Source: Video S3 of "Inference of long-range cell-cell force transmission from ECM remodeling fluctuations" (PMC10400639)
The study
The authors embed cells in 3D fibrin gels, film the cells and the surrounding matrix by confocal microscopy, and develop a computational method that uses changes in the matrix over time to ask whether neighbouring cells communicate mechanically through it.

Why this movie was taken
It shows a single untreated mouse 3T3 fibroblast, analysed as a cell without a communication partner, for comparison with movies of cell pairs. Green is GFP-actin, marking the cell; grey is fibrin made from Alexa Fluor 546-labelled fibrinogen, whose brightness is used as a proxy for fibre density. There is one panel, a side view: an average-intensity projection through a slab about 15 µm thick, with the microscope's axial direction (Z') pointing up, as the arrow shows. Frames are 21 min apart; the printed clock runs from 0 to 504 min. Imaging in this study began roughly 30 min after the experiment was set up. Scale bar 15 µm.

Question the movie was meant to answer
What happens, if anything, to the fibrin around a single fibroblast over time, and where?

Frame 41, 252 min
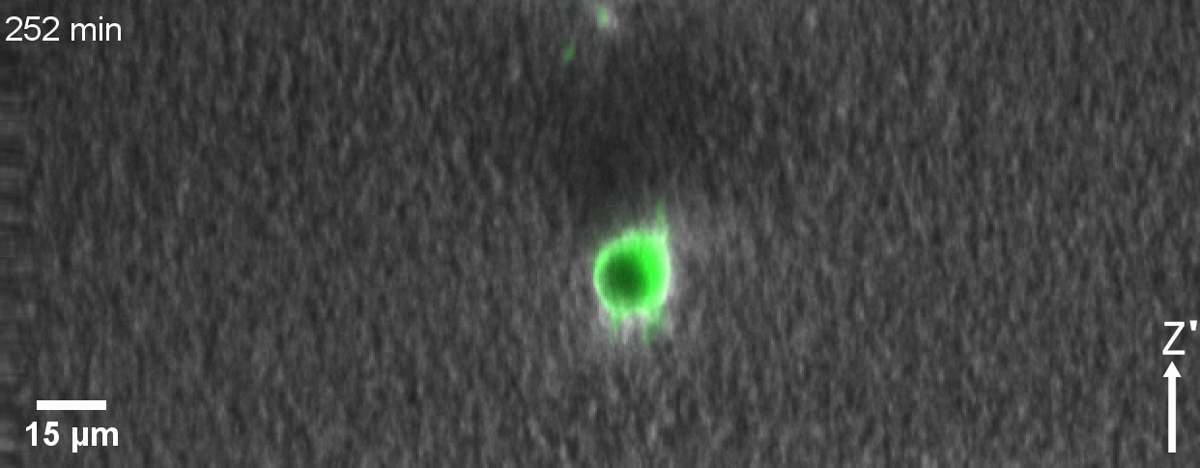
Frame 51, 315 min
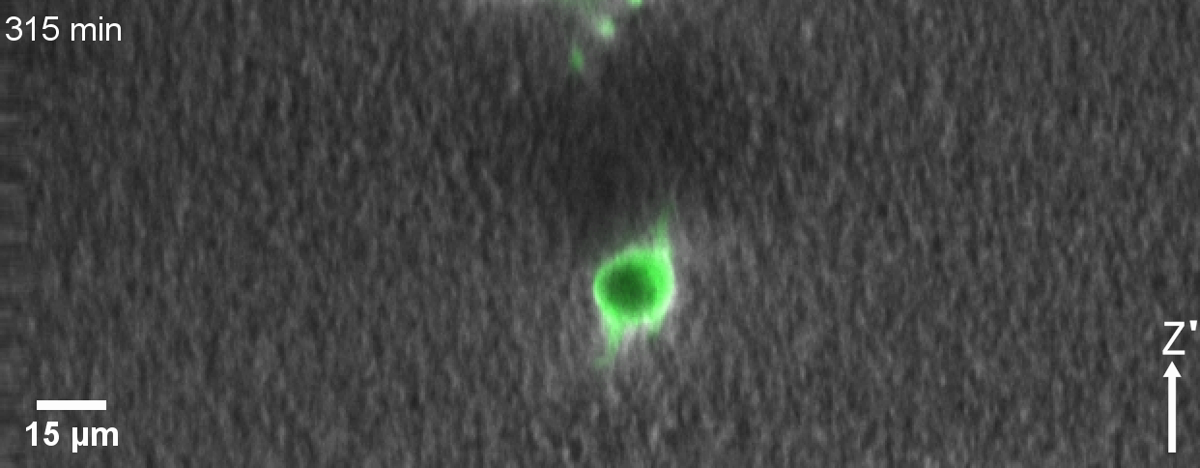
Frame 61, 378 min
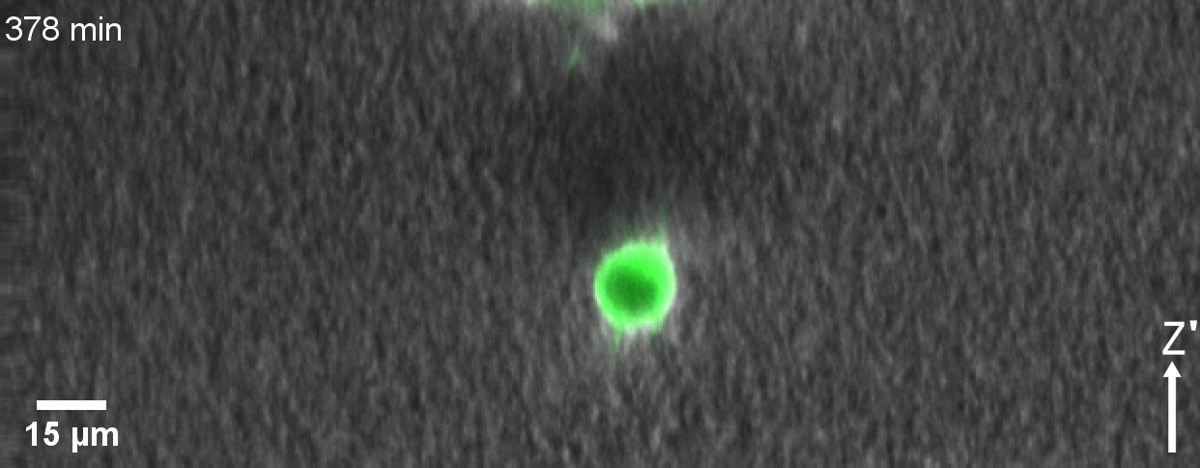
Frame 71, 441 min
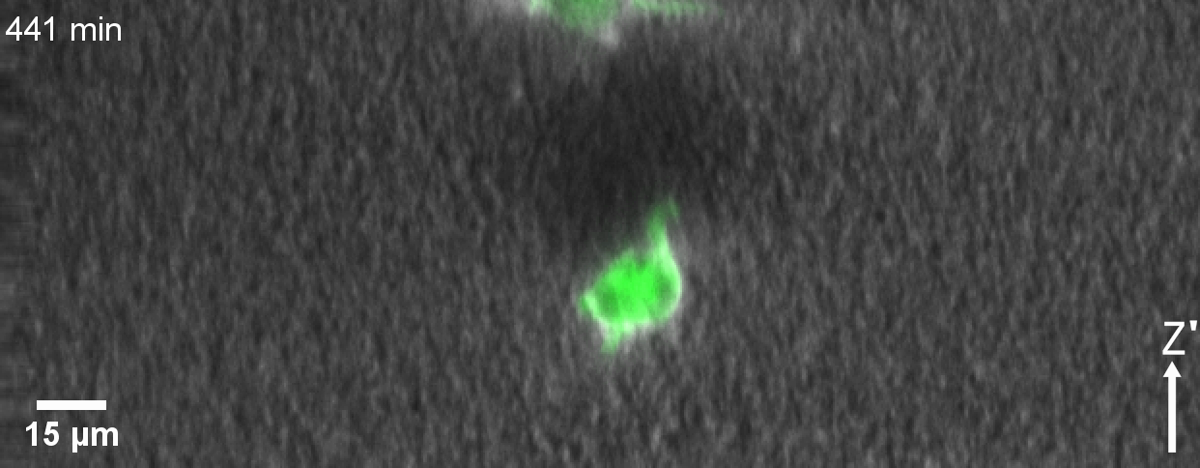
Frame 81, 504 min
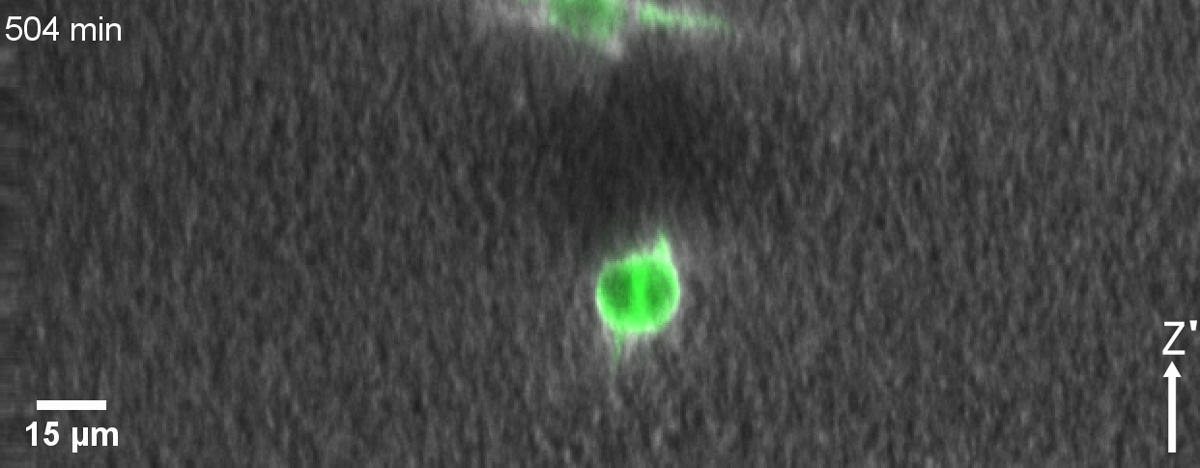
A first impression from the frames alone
Possible furrow regression: two nuclei form, then draw together inside one round outline. Seen: at 441 min the outline is notched above and irregular, with two dim areas about 12 µm apart. By 462 min the notch has gone. Through 504 min the areas sharpen and move to about 9 µm apart, with a narrowing GFP-actin strip between them. Known: daughters normally move apart and re-spread after cleavage. Inference: either the furrow regressed and left a binucleate cell, or the surrounding fibrin pressed two complete daughters together so that the strip is two apposed cortices. The second option would mean the gel cavity resists daughter separation, which flat culture does not show.

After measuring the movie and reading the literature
Dividing fibroblast's two nuclei end close together
In 1 of 1 fibroblast seen dividing in a fibrin gel, the two presumed nuclei move apart and then part of the way back inside one rounded outline, but no deep cleavage furrow is ever seen, so a failed division cannot be told from two young daughters still side by side.

The tests that would decide the matter (a septum in the 3D stack, DNA and membrane labels, bleaching, later fate) cannot be run on this projected movie. Everything below rests on one cell and one division.

What is seen. The fibroblast has one GFP-poor nucleus until 378 min. At 399 min it is round, its nuclear exclusion is almost lost and integrated actin signal is about 70% above 336 min. Two faint dim areas appear by 420 min, about 8.5 um apart. At 441 min they are 12.3 um apart and the outline is irregular with a shallow notch. From 462 to 504 min the outline is round again and the areas are 10.3, 10.1 and 9.3 um apart; the strip between them narrows from 9.3 to 3.9 um. So the reader's distances hold, and most of the return occurs in one 21-min step. Frames 71-83 are only four distinct images. Mitosis is the natural inference.

What it means. Furrow regression needs a furrow. The deepest notch is 3.9 um, leaving a 14.6 um waist; dents before division reach 2.8 um, and one shoulder of the notch is an older protrusion. A deep furrow was not recorded, though a 15-um average and 21-min steps could hide one. Against my preferred reading, the notch then shallows to 1.1 um and the outline re-rounds, as in a binucleate cell. The strip outshines other late cytoplasm at equal depth but is no brighter than this cell's cytoplasm before division, so it may be plain cytoplasm. A red ridge at 483 min is not usable evidence for a fibrin-filled cleft, because red follows GFP in the undivided cell too. Separation then partial return fits anaphase followed by nuclear re-expansion. I favour apposed daughters (65%) over a binucleate cell (25%). Pressure from the gel is untested.

Context. None of the 6 focal cells in three live-pair movies divides in the sampled frames. The source paper does not mention this event in the text searched. Its Methods say cells were checked not to divide, over about 6 h; the apparent division falls later, and Fig. 3B and 3D end near 250 min, so those panels precede it. Supplementary figure pages were searched as text, not viewed. The nearest opened paper, PMC7887597, describes division in collagen and cites 3T3 division in fibrin; that cited study could not be opened. What remains new is a single ambiguous example.

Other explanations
Furrow regression or a binucleate cell: about 25%. For: notch shallows 3.9 to 1.1 um, outline re-rounds, no cleft at 504 min. Against: no deep furrow was recorded (waist at least 14.6 um), so regression is not shown; projection and 21-min steps could hide a furrow.
Single nucleus or no mitosis: about 5%. For: no DNA label. Against: rounding, loss of exclusion, two similar areas afterwards.
Other, including apparent approach from rotation of the axis out of the projected plane: about 5% as the whole story, though it may add to the others. For: the axis tilts about 33 degrees at 420 min, 18 at 441 and near -7 to -8 at the end (from coordinates), so it does turn within the plane. Against: out-of-plane turning cannot be measured here.
Gel pressing complete daughters together (a sub-case of the 65% reading): about 8%. For: dense fibrin shell in red. Against: no force or gel resistance measured, no flat-culture control, and protrusions extend at 441 min.

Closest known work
Nearest opened: PMC7887597 (passages). Cancer and MCF10A cells dividing in collagen push the matrix and elongate; it also cites an earlier study in which 3T3 fibroblasts divide in fibrin while keeping long thin protrusions. Same: division in a 3D fibrous gel, and 3T3 in fibrin in the cited study. Differs: elongation is the subject; the passages I read do not describe a re-rounded doublet. The cited study (recalled as Lesman et al. 2014) was not found or opened, so it may already show this.
PMC4872764 (passages opened): HT1080 in collagen divide, daughters divide again. Differs: elongated mode.
PMC3382600 (passages opened): HeLa under 3-7 um confinement, multi-daughter divisions and occasional re-fusion. Differs: stiff device, HeLa.
PMC5192180: seen as a search entry only; abscission failure with binucleate outcome.
Left as new: only one more example, in a GFP-actin 3T3 cell in fibrin, of nuclei partly returning within one rounded outline; no new mechanism.

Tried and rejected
1. Red ridge between the nuclei as a fibrin-filled cleft: at 483 min red is 8-13.5 units above the flanks in the three middle row blocks, but near zero or negative at other times, and red follows GFP inside the undivided interphase cell (partial correlation 0.70-0.89). Both labels were excited at 488 nm. Bleed-through, cytoplasmic signal or thickness can explain it.
2. Strip brightness as proof of a double cortex: not decisive.
3. Automatic minimum finder found nothing at 441-504 min because the core was too eroded; replaced by a check.
4. A check's 420 min separation (12.3 um) rejected as a cell-edge error, with the 54-degree tilt drawn from it; my first draft used both. The horizontal GFP-dip spacing (13.0, 13.0, 12.0, 11.5, 11.1 um) is dropped because the first values sit near the window edge.
5. Waist at thresholds 90 and 110 breaks into the dim nucleus before mitosis; not used.
6. First script failed on a missing module.

